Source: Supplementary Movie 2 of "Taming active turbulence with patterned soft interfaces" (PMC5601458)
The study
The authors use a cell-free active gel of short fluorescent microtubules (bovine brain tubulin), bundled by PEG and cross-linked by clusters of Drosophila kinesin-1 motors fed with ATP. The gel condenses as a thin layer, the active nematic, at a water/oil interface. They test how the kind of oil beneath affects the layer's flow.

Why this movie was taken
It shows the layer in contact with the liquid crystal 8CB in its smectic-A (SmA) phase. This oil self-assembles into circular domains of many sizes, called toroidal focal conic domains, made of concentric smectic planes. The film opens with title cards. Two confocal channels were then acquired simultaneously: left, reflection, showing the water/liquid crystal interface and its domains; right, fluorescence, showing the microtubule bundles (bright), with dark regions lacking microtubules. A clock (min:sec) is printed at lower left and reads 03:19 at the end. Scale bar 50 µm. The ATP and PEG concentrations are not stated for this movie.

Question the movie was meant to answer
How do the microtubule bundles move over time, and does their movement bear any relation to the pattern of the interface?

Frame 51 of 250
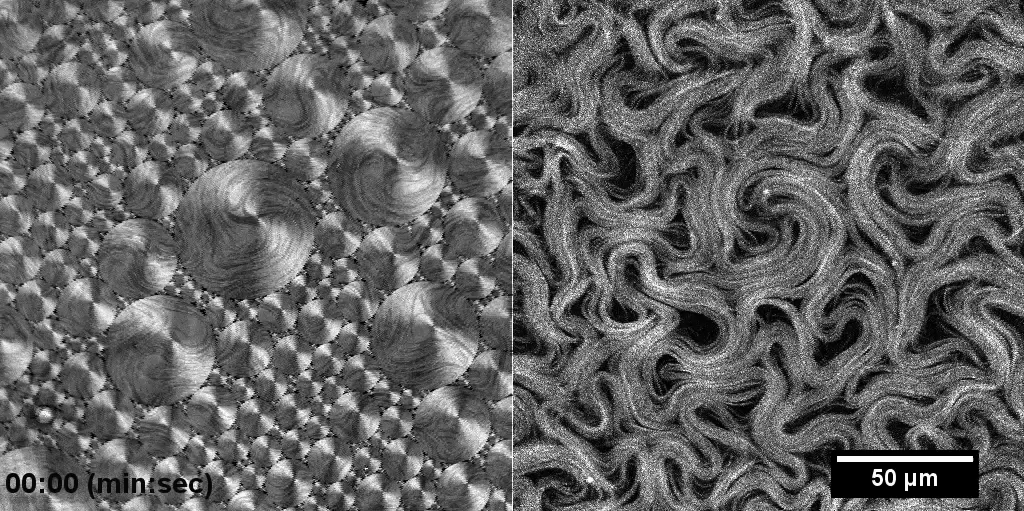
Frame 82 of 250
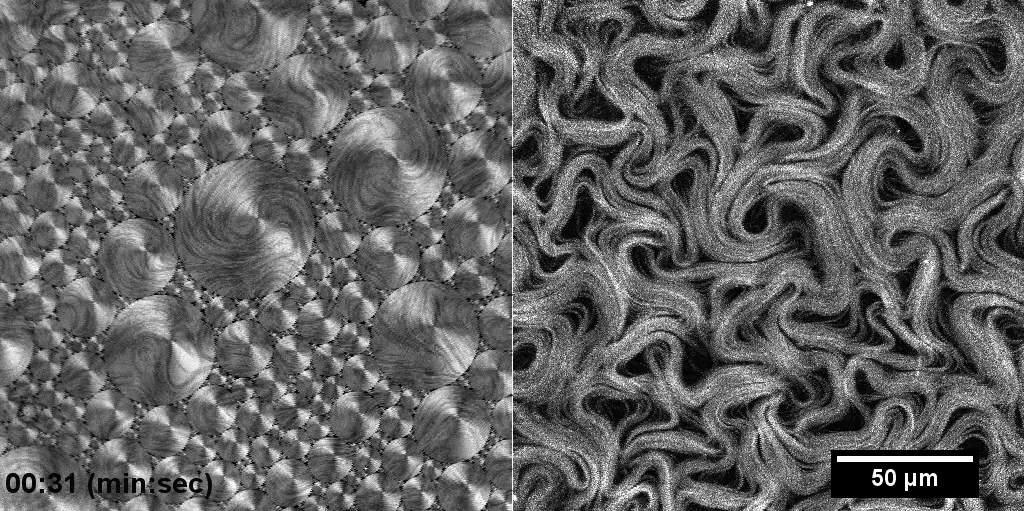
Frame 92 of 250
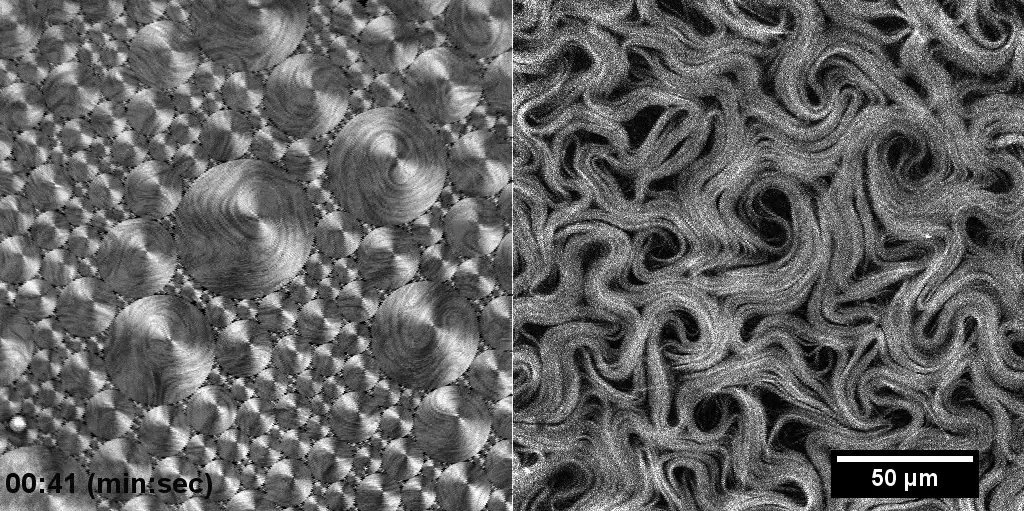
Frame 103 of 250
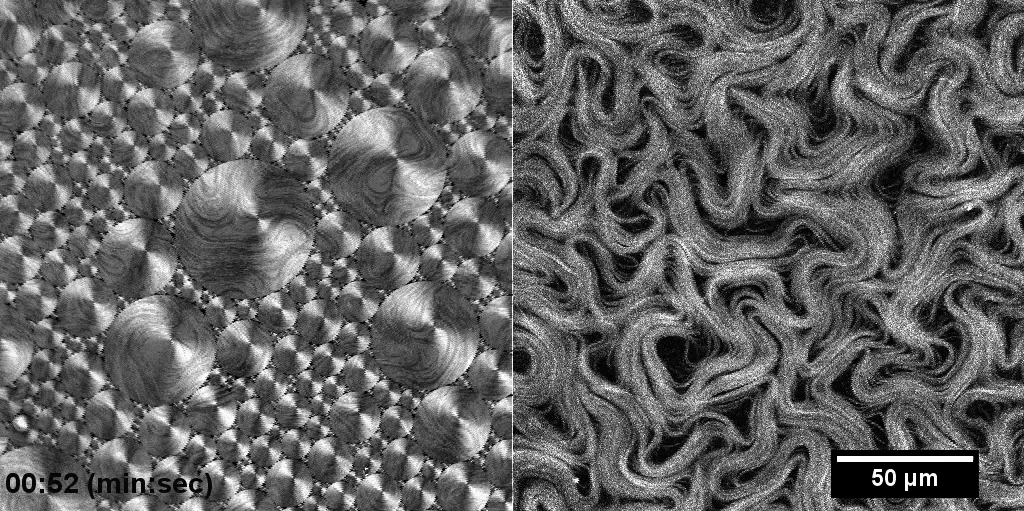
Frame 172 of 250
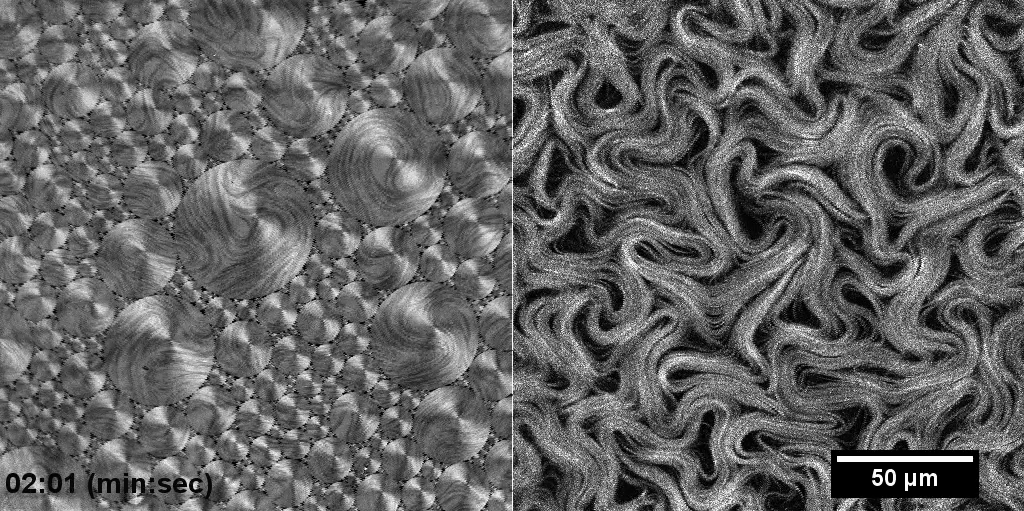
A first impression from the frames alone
Each large disc keeps one flow direction even after its bundle pattern is destroyed. Seen: circulation never reverses on these discs, although the bundles often lie in irregular folds across them (largest disc at 00:52, 01:19, 02:23 and 02:56). Concentric rings favour neither sense, and without steering a turbulent layer should lose a vortex's sign as its folds are replaced. Inference: memory of direction is not held by a complete whirl. It may reside in surviving curved bundles near the rim, in the spiral tilt of the folds, or in flow entrained from neighbours; inertia is negligible at this scale.

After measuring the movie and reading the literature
Five large swirls keep their turning direction
In this movie the microtubule layer on all five large discs kept one direction of turning for 199 seconds, as the source paper already says of its swirls; the bundles usually kept a spiral lean throughout, while smaller discs, and some large ones in two other movies, did reverse.

A sheet of motor-driven microtubules normally churns without lasting direction. Over a smectic oil with circular domains it spins above the larger ones. The first reader noticed that each large swirl keeps its direction although the bundle pattern repeatedly falls apart, and asked where the memory lies.

The cause could not be tested: no movie stops and restarts the motors or alters the bundles. The observation, though, holds. Optical flow over 199 seconds shows no reversal on 5 of 5 discs from 32 to 52 µm; two turn clockwise, three counter-clockwise. Ring cross-correlation agrees on all five in fluorescence, with at most 2% disagreement in reflection. The same measurement finds reversals on 4 of 4 discs of 26-30 µm.

'Destroyed' needs correcting. What is lost is alignment along the rings. The spiral lean of the bundles remains: on 4 of 5 discs it never opposes the flow. On the small discs lean and flow flip together. I infer that leaning bundles push the flow, and the flow leans new folds the same way. This is one of the reader's own suggestions, supported only by correlation. Some measurements speak against it: the 32 µm disc kept flowing for about ten seconds with almost no lean, lean clearly precedes flow on only 1 of 5 discs, and one 63 µm swirl in Movie 5 has the 'wrong' lean in 29% of samples without reversing by flow. Flow from neighbours may help, though flow peaks well inside the discs.

The rule is not universal. Among swirls above 31 µm, 6 of 9 in Movie 5 and 1 of 3 in Movie 4 never reverse by flow. In Movie 5 a 59 µm swirl reverses at about 55 s, its spiral re-forming as a mirror image. In Movie 4 a 111 µm disc persists, but discs of 74 and 42 µm reverse. Without discs (Movie 1) no sampling circle keeps one sign.

The source paper says it outright: handedness is 'randomly selected upon self-assembly' and 'preserved through these episodes of structural instability'. It also reports the roughly 25 s cycle. I viewed Figs. 2, 5 and 6, and only the captions of the others. The headline finding is therefore already in print. What I did not find there is the lean-flow correlation and the exceptions: modest additions, resting on one clear large-swirl reversal in Movie 5 and changes of sign in Movie 4. A fair test is to count reversals in longer two-channel films and ask whether each follows a nearly concentric state.

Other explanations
1. Flow entrained from neighbours. For: some touching discs counter-rotate; the 32 and 52 µm discs nearly stop together (frames 189-190); the 32 µm disc keeps flowing with no tilt; highest speed correlation between discs is 0.42. Against: flow peaks at 0.33-0.66 of the radius and is small outside the rim (0.11 against 1.47 µm/s on the 52 µm disc); 6 of 10 disc pairs have speed correlation within 0.11 of zero. About 20% as main cause; it may help at near-stops. No perturbation test.
2. Memory in surviving curved bundles near the rim. For: on the 146 µm swirl tilt never flips beyond 0.6 of the radius but does in 17% of core samples. Against: flow in the inner annuli of 4 of 5 discs never reverses. Tilt by annulus was not measured in the main movie. About 15%; a variant of the main reading.
3. Built-in chirality. Against: both senses in one field, and some discs reverse. About 3% as a global bias; a disc-specific bias is untested.
4. Measurement artefact. Made unlikely by two methods, two channels and detected reversals.
5. Too short a film. Partly true: only about 6-9 cycles of 22-31 s, and longer movies do show reversals.

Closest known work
PMC5601458 (the source paper, opened and read): the nearest, and the only paper I opened. Same system, same claim, stated in words; it gives no signed circulation over time, no carrier of the memory and no exceptions. Left as possibly new: the tilt-flow correlation and the reversals on some large swirls. Not opened, seen as search openings only: PMC9637202 (active boundary layers in confined active nematics), PMC5121334 (active nematic shells), PMC9894751 (chirality set by passive nematic defects); whether any treats handedness memory was not checked. Five searches covered only titles and abstracts of open papers, so absence of a closer paper is weak evidence.

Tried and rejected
Drift and repeated frames: none that matters. Off-disc circles in the main movie: 2 of 200 never reverse, minority-direction time 24-35%, so persistence is tied to discs, not to averaging area. Common external forcing: speeds of the five discs are mostly uncorrelated. One handedness for all: rejected. First tilt values on the 29 µm disc were corrupted by the scale bar; masked and redone. A general tilt-leads-flow claim: dropped, 1 of 5 discs. A strict size rule for reversals: dropped because of Movie 4. Movie 6 velocity is too weak to lean on.

